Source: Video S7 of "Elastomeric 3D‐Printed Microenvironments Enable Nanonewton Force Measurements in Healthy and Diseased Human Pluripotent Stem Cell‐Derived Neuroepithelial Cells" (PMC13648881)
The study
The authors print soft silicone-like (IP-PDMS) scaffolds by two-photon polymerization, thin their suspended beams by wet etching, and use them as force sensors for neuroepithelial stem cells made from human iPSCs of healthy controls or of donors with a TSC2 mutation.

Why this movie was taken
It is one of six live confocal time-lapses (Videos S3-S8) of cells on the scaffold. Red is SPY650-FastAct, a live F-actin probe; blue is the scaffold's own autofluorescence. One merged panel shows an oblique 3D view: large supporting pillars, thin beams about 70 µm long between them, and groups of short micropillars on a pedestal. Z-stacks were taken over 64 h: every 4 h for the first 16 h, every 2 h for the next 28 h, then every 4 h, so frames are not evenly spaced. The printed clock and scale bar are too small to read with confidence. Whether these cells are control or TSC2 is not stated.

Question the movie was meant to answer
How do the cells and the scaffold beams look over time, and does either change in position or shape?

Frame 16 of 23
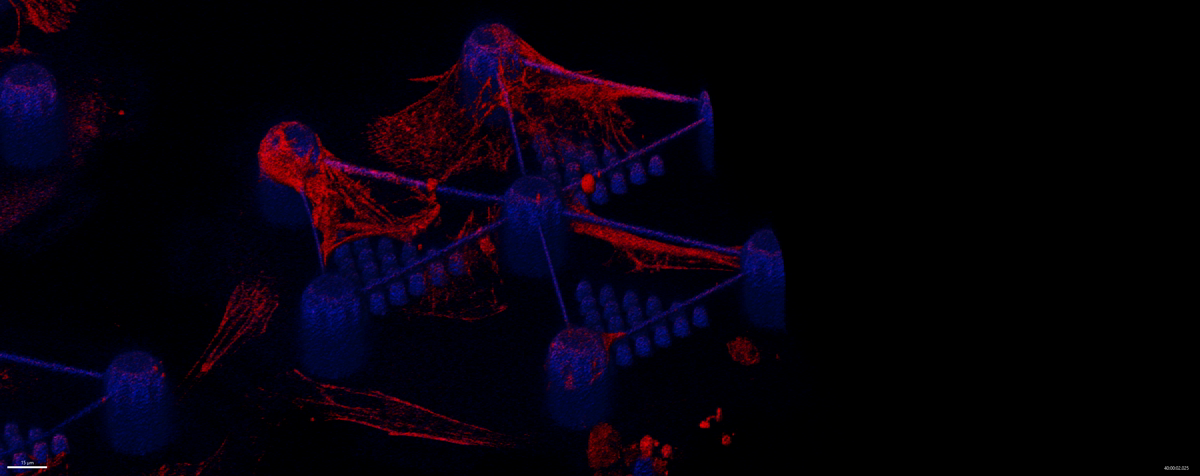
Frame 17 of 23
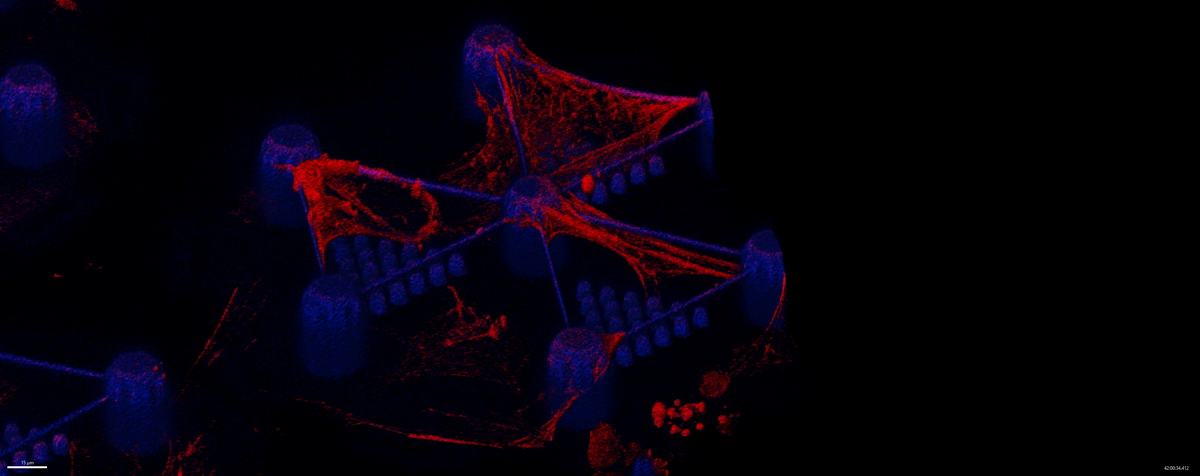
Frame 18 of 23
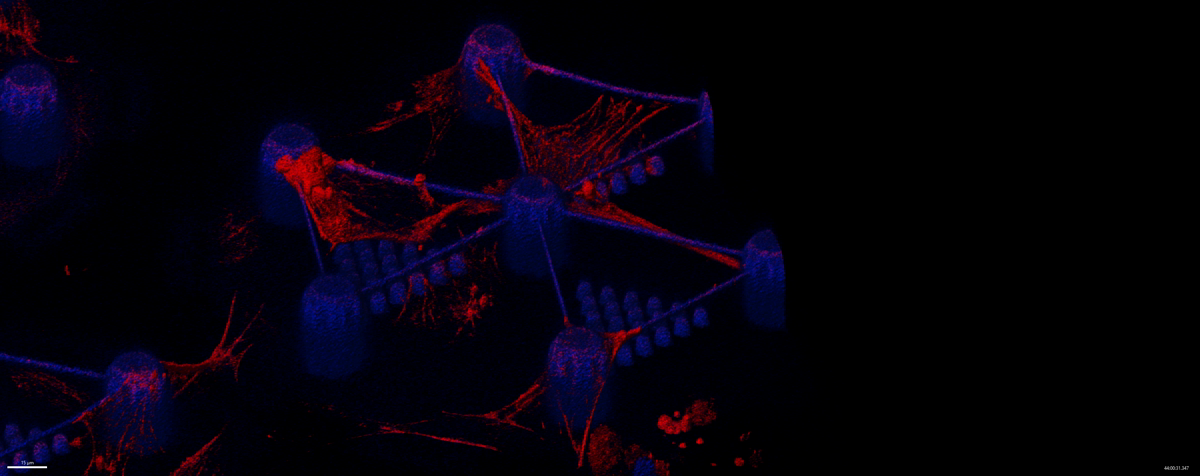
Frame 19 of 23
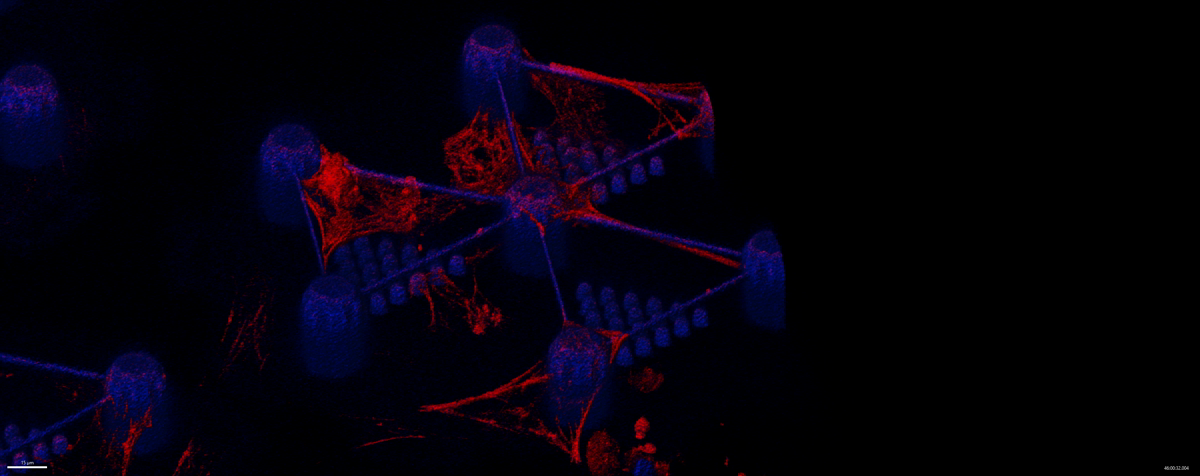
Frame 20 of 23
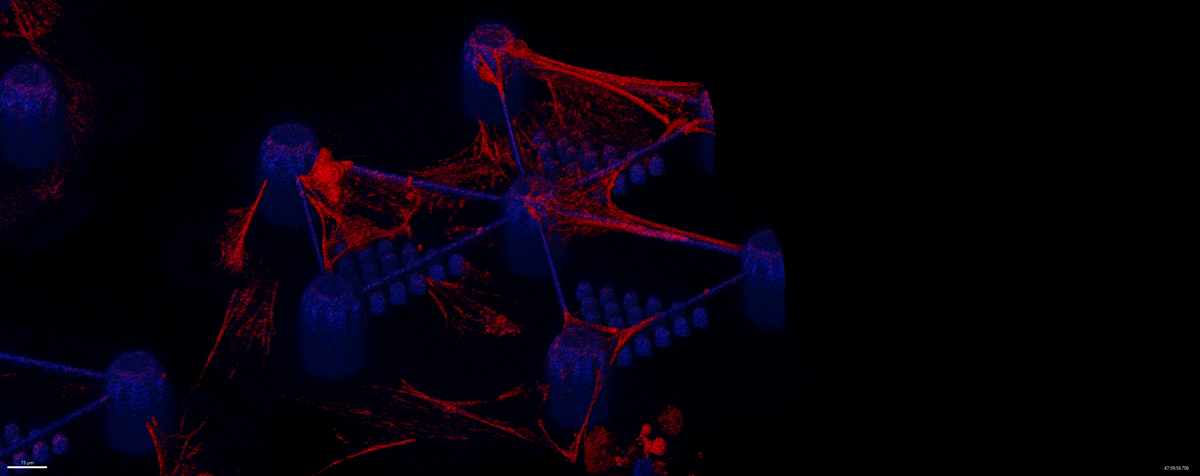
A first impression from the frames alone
Bending follows how actin spans a bay more than how much actin lies on the beam. The bay-filling sheet at 17 bends two beams strongly, whereas thick bundles along the upper beam at 19-21 leave it almost straight. At 22 the widened bridge bends the outer beams that frame it while its own beam stays nearly straight. Mechanically, a beam is compliant sideways and stiff along its axis, so load carried along it to the rigid pillars is hidden. This is an inferred rule, and frame 23 tests it: the cables regain a concave rim and the beam bows again by about 0.7 µm. A straight beam therefore need not mean relaxed cells.

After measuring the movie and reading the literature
Thick actin does not always bend a beam
In one scaffold of human neural cells, the same soft beam was strongly bent at some times and almost straight at others under equal or more actin; the side with more actin usually matched the direction of bending, but neither actin side nor angle predicted how far it bent.

What could not be tested comes first. No cut, drug or second sample exists: the six live movies are three views of one scaffold, with and without actin. Force carried along a beam, cancelled between sides, or absent cannot be told apart here.

What is seen is solid. From above, with no actin covering the beams, the top-to-far-right beam bows 1.68 and 1.78 µm at frames 17-18, is nearly straight (0.08-0.24) at 19-21 under as much or more actin, and bows 0.90 at 23. At 22 the bridge's own beam stays at 0.18 while centre-far-right is pulled 0.72 toward the bridge. The bottom-right bow of 1.41 belongs to a separate corner cell, and the bottom-centre 1.09 has a mixed source.

The proposed rule, that actin direction matters more than amount, gets limited support. Loaded beams with the least cross-beam actin were bent in 1 of 9 cases, as the rule says, but those with the most were bent in only 6 of 25, and intermediate ones in 12 of 20. Across beams, bow size does not follow cross-beam fraction (rho -0.02) and does follow along-beam actin (0.54).

I tried a simpler rule, sidedness. It helps with direction: 31 of 35 bent beam-frames, or 17 of 19 episodes, point to the side with more actin. Beams mostly bend inward anyway, so chance alone gives about 26 of 35 (p=0.012), and outward events agree only 3 of 5. It fails for size: 6 of 17 balanced and 8 of 26 one-sided loaded beam-frames are bent. At 19-21 actin does lie on both sides of the beam, unlike at 17, so cancelled pulls remain my leading guess for that beam, at 0.4, but frame 16 is balanced and bent, and frame 18, the largest bow, has little visible actin touching it. No vertical bending was found at 19-21 within about 0.3 µm.

The broader moral is already printed. PMC12557527 states that deflected fibres miss axial force and so underestimate contractility. The source paper traces what looks like this very beam in Fig. S11, shows recoil in S13, and excludes beams with several cells or attachments, but in what I read does not compare bow with actin side or direction.

Verdict: the observation is real, in one sample; its rule is only partly supported; what it teaches is mostly known.

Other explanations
1. Orientation rule (first reader): along-beam bundles hide their load. For: loaded beams with the least cross-beam actin (<0.15) are bent in only 1 of 9, which includes frames 20-21. Against: the most cross-beam actin (>0.3) also bends few, 6 of 25, and intermediate 12 of 20; rho with |bow| -0.02 overall, -0.07 in loaded frames; along-beam actin correlates 0.54, cross 0.42, on-beam amount 0.35-0.40; frame 17 has a mix (0.21) close to 19 (0.16). About 0.3 as main cause at 19-21; untested causally.
2. Cells relaxed at 19-21: not excluded, no recoil test. About 0.2.
3. Hidden vertical load: against, 0.06, 0.18, -0.29 µm at 19-21 within about 0.3; frame 16 gives 0.82. The oblique fit is approximate. About 0.07.
4. Tracing, drift or occlusion: against, S4 has no actin overlay, drift was registered, a bare beam (bottom-left to centre) stays within 0.16. About 0.03.
Frame 18 separately: processes below the display floor, or slow recovery; permanent set excluded because bow is 0.08 at 19.

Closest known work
Nearest: PMC12557527 (passages opened), two-photon fibre arrays: lateral deflection misses axial force, so contractility is underestimated, especially for large adherent cells aligned with fibres. Same: a straight fibre need not mean a relaxed cell. Differs: other cells, tension-dominated fibres, not one beam followed through loading.
PMC7374753 (passages opened): lateral protrusions pull suspended fibres inward; vectors assumed along stress fibres and curved edges. Differs: fibroblasts, orientation assumed.
PMC8391736 (passages opened): concave arcs set by line and surface tension; they form even without NM IIA, so a concave rim alone is not a force gauge. Differs: micropatterns, no beams.
Left as new: only the descriptive case of one beam going bent, straight under heavy actin, then bent, and the modest match of direction with actin side, in one sample.

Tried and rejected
Side balance as predictor of bending size: failed. Orientation as predictor of size: failed over all beams, with 1 of 9 bent at the lowest cross-fraction as the only support. Leave-one-beam-out fits: R2 0.10-0.14 for signed side measures, about 0 or negative for orientation and on-beam amount. My first sign test (null 19.9, p=0.001) was too generous because it ignored the inward habit; replaced by the within-beam null 26.2, p=0.012. Hidden vertical bending at 19-21: not found; the estimate is unreliable for centre-top and bottom-centre. Concave-edge curvature not measured, so the frame 23 concave-rim prediction is only seen by eye. Searches found nothing closer.

